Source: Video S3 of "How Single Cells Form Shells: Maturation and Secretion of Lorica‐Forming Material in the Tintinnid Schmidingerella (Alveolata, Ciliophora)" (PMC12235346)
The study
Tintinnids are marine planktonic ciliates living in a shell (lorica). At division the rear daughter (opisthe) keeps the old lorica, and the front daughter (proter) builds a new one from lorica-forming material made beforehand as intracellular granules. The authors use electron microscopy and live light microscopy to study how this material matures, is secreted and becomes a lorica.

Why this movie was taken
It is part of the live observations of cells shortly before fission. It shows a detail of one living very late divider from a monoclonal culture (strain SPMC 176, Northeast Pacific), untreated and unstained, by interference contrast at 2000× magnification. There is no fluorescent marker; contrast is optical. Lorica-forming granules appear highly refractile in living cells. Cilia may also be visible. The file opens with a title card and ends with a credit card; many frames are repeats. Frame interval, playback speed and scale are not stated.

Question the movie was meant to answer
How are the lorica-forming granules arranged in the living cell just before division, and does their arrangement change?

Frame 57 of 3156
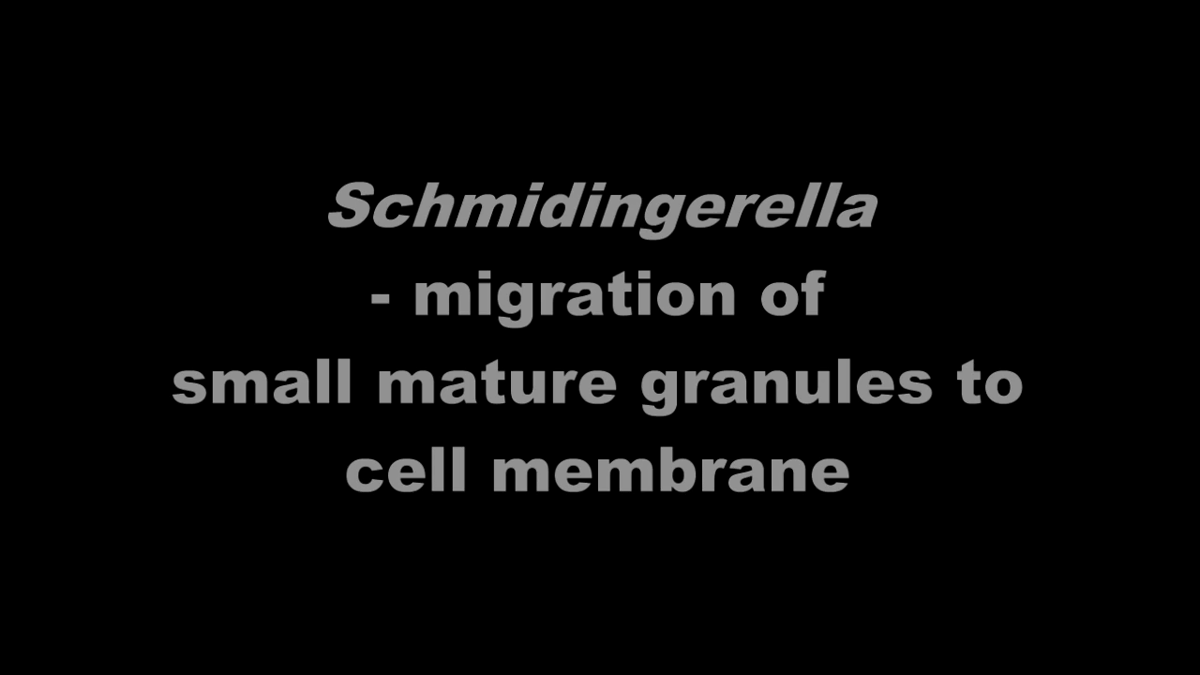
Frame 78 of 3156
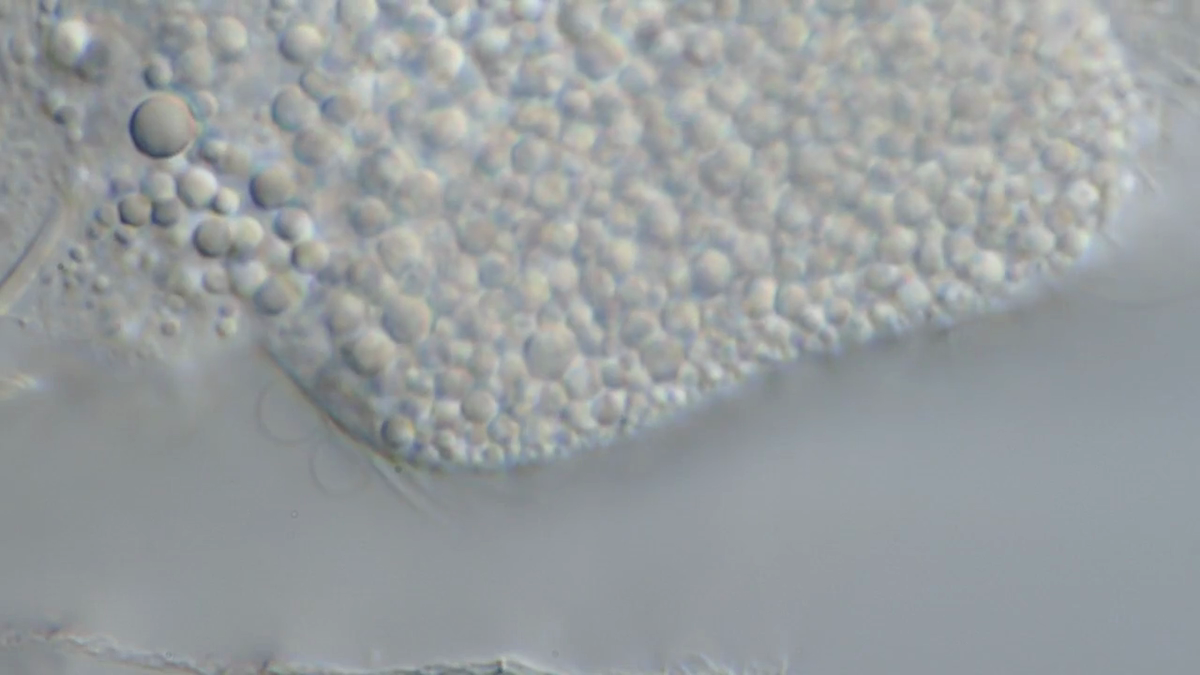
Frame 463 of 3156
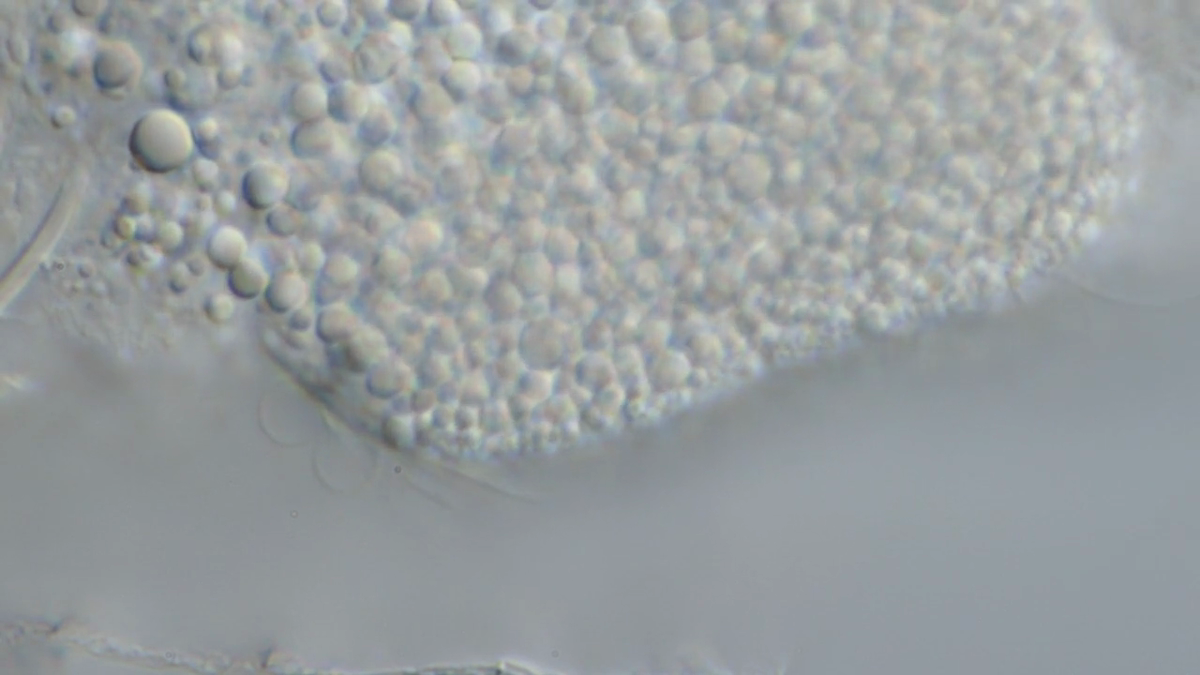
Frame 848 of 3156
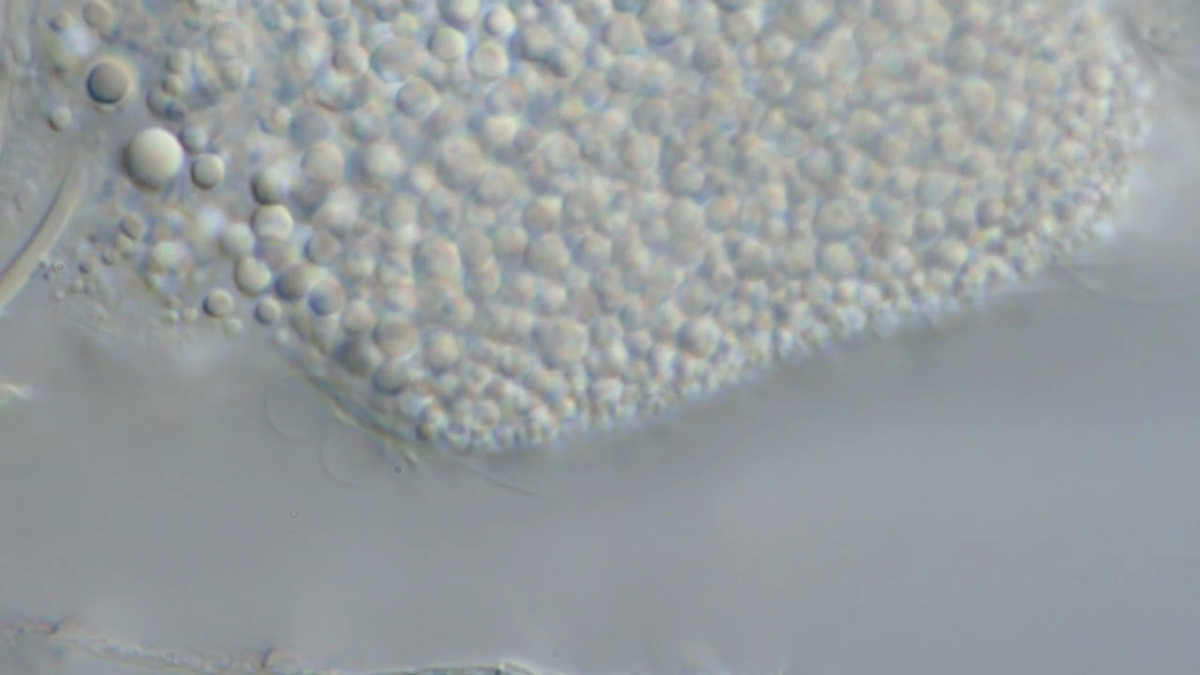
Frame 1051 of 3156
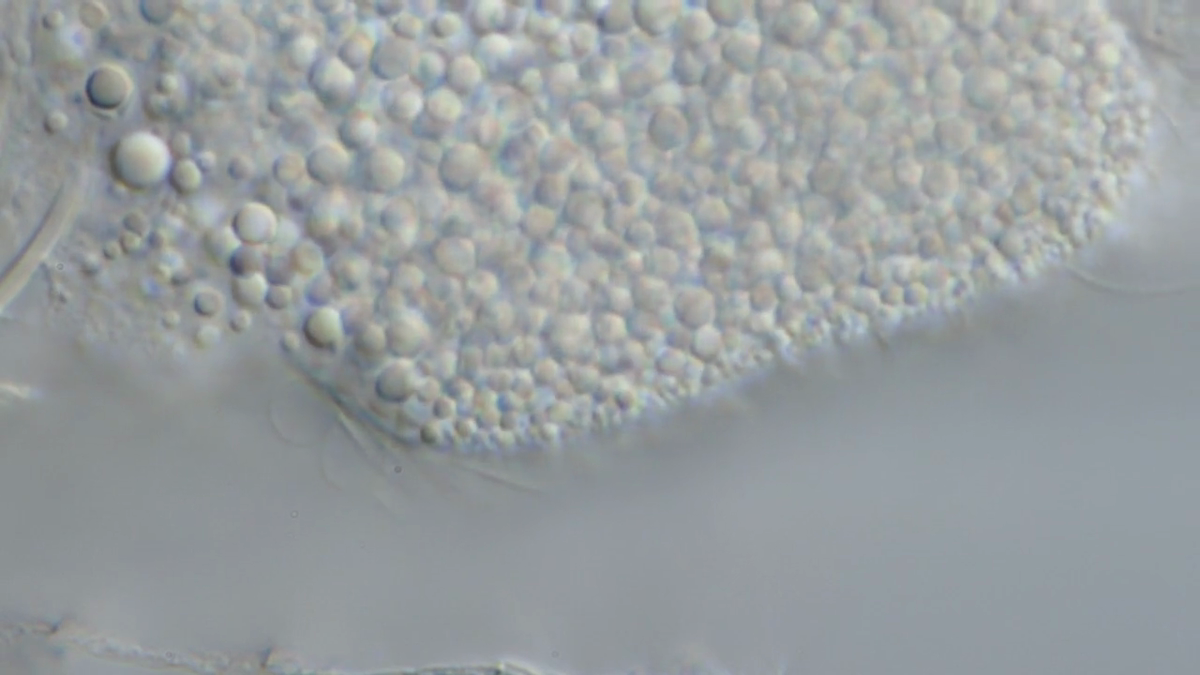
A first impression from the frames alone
A stationary large granule may serve as a depth marker, and the granules between it and the membrane seem to become finer and more numerous. Seen: what appears to be the same large granule stays near one spot behind the cortical layer (144, 231, 318, 405, 463, 579, 666). Its distance to the edge hardly changes. At 144 and 231 it is about as sharp as at 579 and 666. Early on, medium granules plus a thin fine row lie between it and the membrane. By 579-666, and most clearly at 840-848, tiny granules fill much of this zone several deep. The notes dismissed the deepening as a change of plane. If the marker shows the plane was similar, part of it could be real sorting, with small granules filling gaps as medium ones leave. Inference: shaking of the packed store by the jerks could percolate small granules toward the edge without motors. The marker's identity after 666 is uncertain, and no single granule was followed.

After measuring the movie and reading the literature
Finer granules at cell edge: not clearly sorting
In one stretch of film of one dividing shell-building ciliate, the outermost row of storage granules looks finer for a while beside a large granule that stays put, but the deeper rows do not, the view is slowly shifting through the cell, and seven sudden jerks had no detectable effect on the arrangement.

Two tests that the claim needs could not be run: a z-stack to separate a shifting plane from real sorting, and tracking of single small and large granules. Everything below is one cell, one movie.

Before division, the front daughter of Schmidingerella carries a packed store of shell-forming granules, small ones under the membrane. The first reader proposed that a stationary large granule marks depth, that the zone between it and the membrane becomes finer, and that jerks might percolate small granules outward.

The marker is real from frame 145 to about 733 and keeps its distance from the edge. It then fades, so frames 840-848 lack a reliable marker. As a depth gauge it is imperfect: at 577-661 it is sharp again but looks different, and an isolated granule drifts and turns from dark-centred to bright while fixed debris stays almost equally sharp. The cell's section was shifting.

In frames matched on both granules, the outermost band became finer (0.39 to 0.59), while the band 50-75 px in became coarser (0.25 to 0.15). The outer rise survives edge shifts of up to 6 px but vanishes at 10, and blur cannot create it. Fining several granules deep is not supported. The change is not progressive, and none of the four later shots repeats it clearly; one shows a weak rise on a poor edge fit.

The jerk idea has no support. Seven jerks carry about 5.5% of the summed change, and arrangements survive a jerk about as well as an equal quiet interval (0.848 vs 0.824 at 24 frames). Against this, single jerk steps are slightly less correlated than quiet steps (0.942 vs 0.954), two of seven are followed by a finer outer band, and one moves most blocks outward. Quiet rearrangement is well above the noise of rigid objects. Outward drift is weak, though positive in six of six blocks, and not resolved by size.

The authors already state that small granules push through large ones and that this movie shows it. Their fixed serial sections show small granules several deep at the cluster's centre and large ones almost at the membrane at its margin, so a small shift of view would mimic deepening. An earlier paper described the strip in stained cells.

Best reading, inferred: a reshuffling, already layered pack seen through a slowly moving section, with possible real arrival of small granules at the very edge. The cause is untested. Frame interval is unknown and every sixth frame was used.

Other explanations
(1) Real size sorting as the authors state, as main cause here: about 30%. For: outer band 0.39 to 0.59 in matched frames, robust to edge shifts up to 6 px; 6 of 6 blocks between marker and edge have positive mean outward drift, 0.03-0.23 px per quiet step; a weak outer rise in 1909-2485 not explained by sharpness. Against: only 1 of 6 blocks is about 3 SE from zero and the blocks are not independent or resolved by granule size; deeper bands coarsen; no monotonic course.
(2) Jerk-driven percolation: about 3-5%. No detectable effect at 7 jerks: summed decorrelation 0.42 of 7.62 (about 5.5%), lag-30 correlation 0.755 with a jerk vs 0.740 without, p=0.53. At the 5 jerks up to frame 733: lag 12 0.914 vs 0.917, lag 24 0.848 vs 0.824, lag 48 0.742 vs 0.679 (windows overlap). Against my reading: per step, jerk correlation is slightly lower (0.942 vs 0.954); the outer band rises at 2 of 7 jerks (559: 0.38 to 0.49; 817: 0.45 to 0.53), both with higher marker sharpness afterwards; at 655 blocks move 1.2-2.7 px outward relative to the marker in five of six. A slow cumulative effect or continuous small agitation is not excluded.
(3) Defocus alone creating fine texture: about 2% (blur control).

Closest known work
PMC12235346 (source, opened): nearest. Same process in the same movie, stated in words; left over: numbers over time, the caveat on focal plane, and the absence of a detectable jerk effect. PMC11853588 (opened): first report of the peripheral stripe of small granules embedded in bigger ones, stained cells, static. PMC10284390 (opened): zebrafish oocyte cortical granules carried to the surface by outward flows linked to yolk-granule fusion and by microtubule asters; same theme, other cell, mechanism demonstrated. PMC8055975 and PMC9259689 (search openings only): Brazil-nut segregation in grains and sediment, not in cells.

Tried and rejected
First edge fit lay outside the cell and was replaced. Multi-scale blob detection did not return the marker as one object; its flat counts carry no weight. Shape-template counting found the marker at 145 and 247 but not at 415-847; its wedge counts (small 32.6 to 25.7, medium 2.9 to 6.7, large 1.7 to 1.1) are not relied on, and the fall in small granules speaks against the reader's claim as much as the fall in large ones speaks for it. Fixed debris as a focus reference was rejected because the cell shifts relative to it.

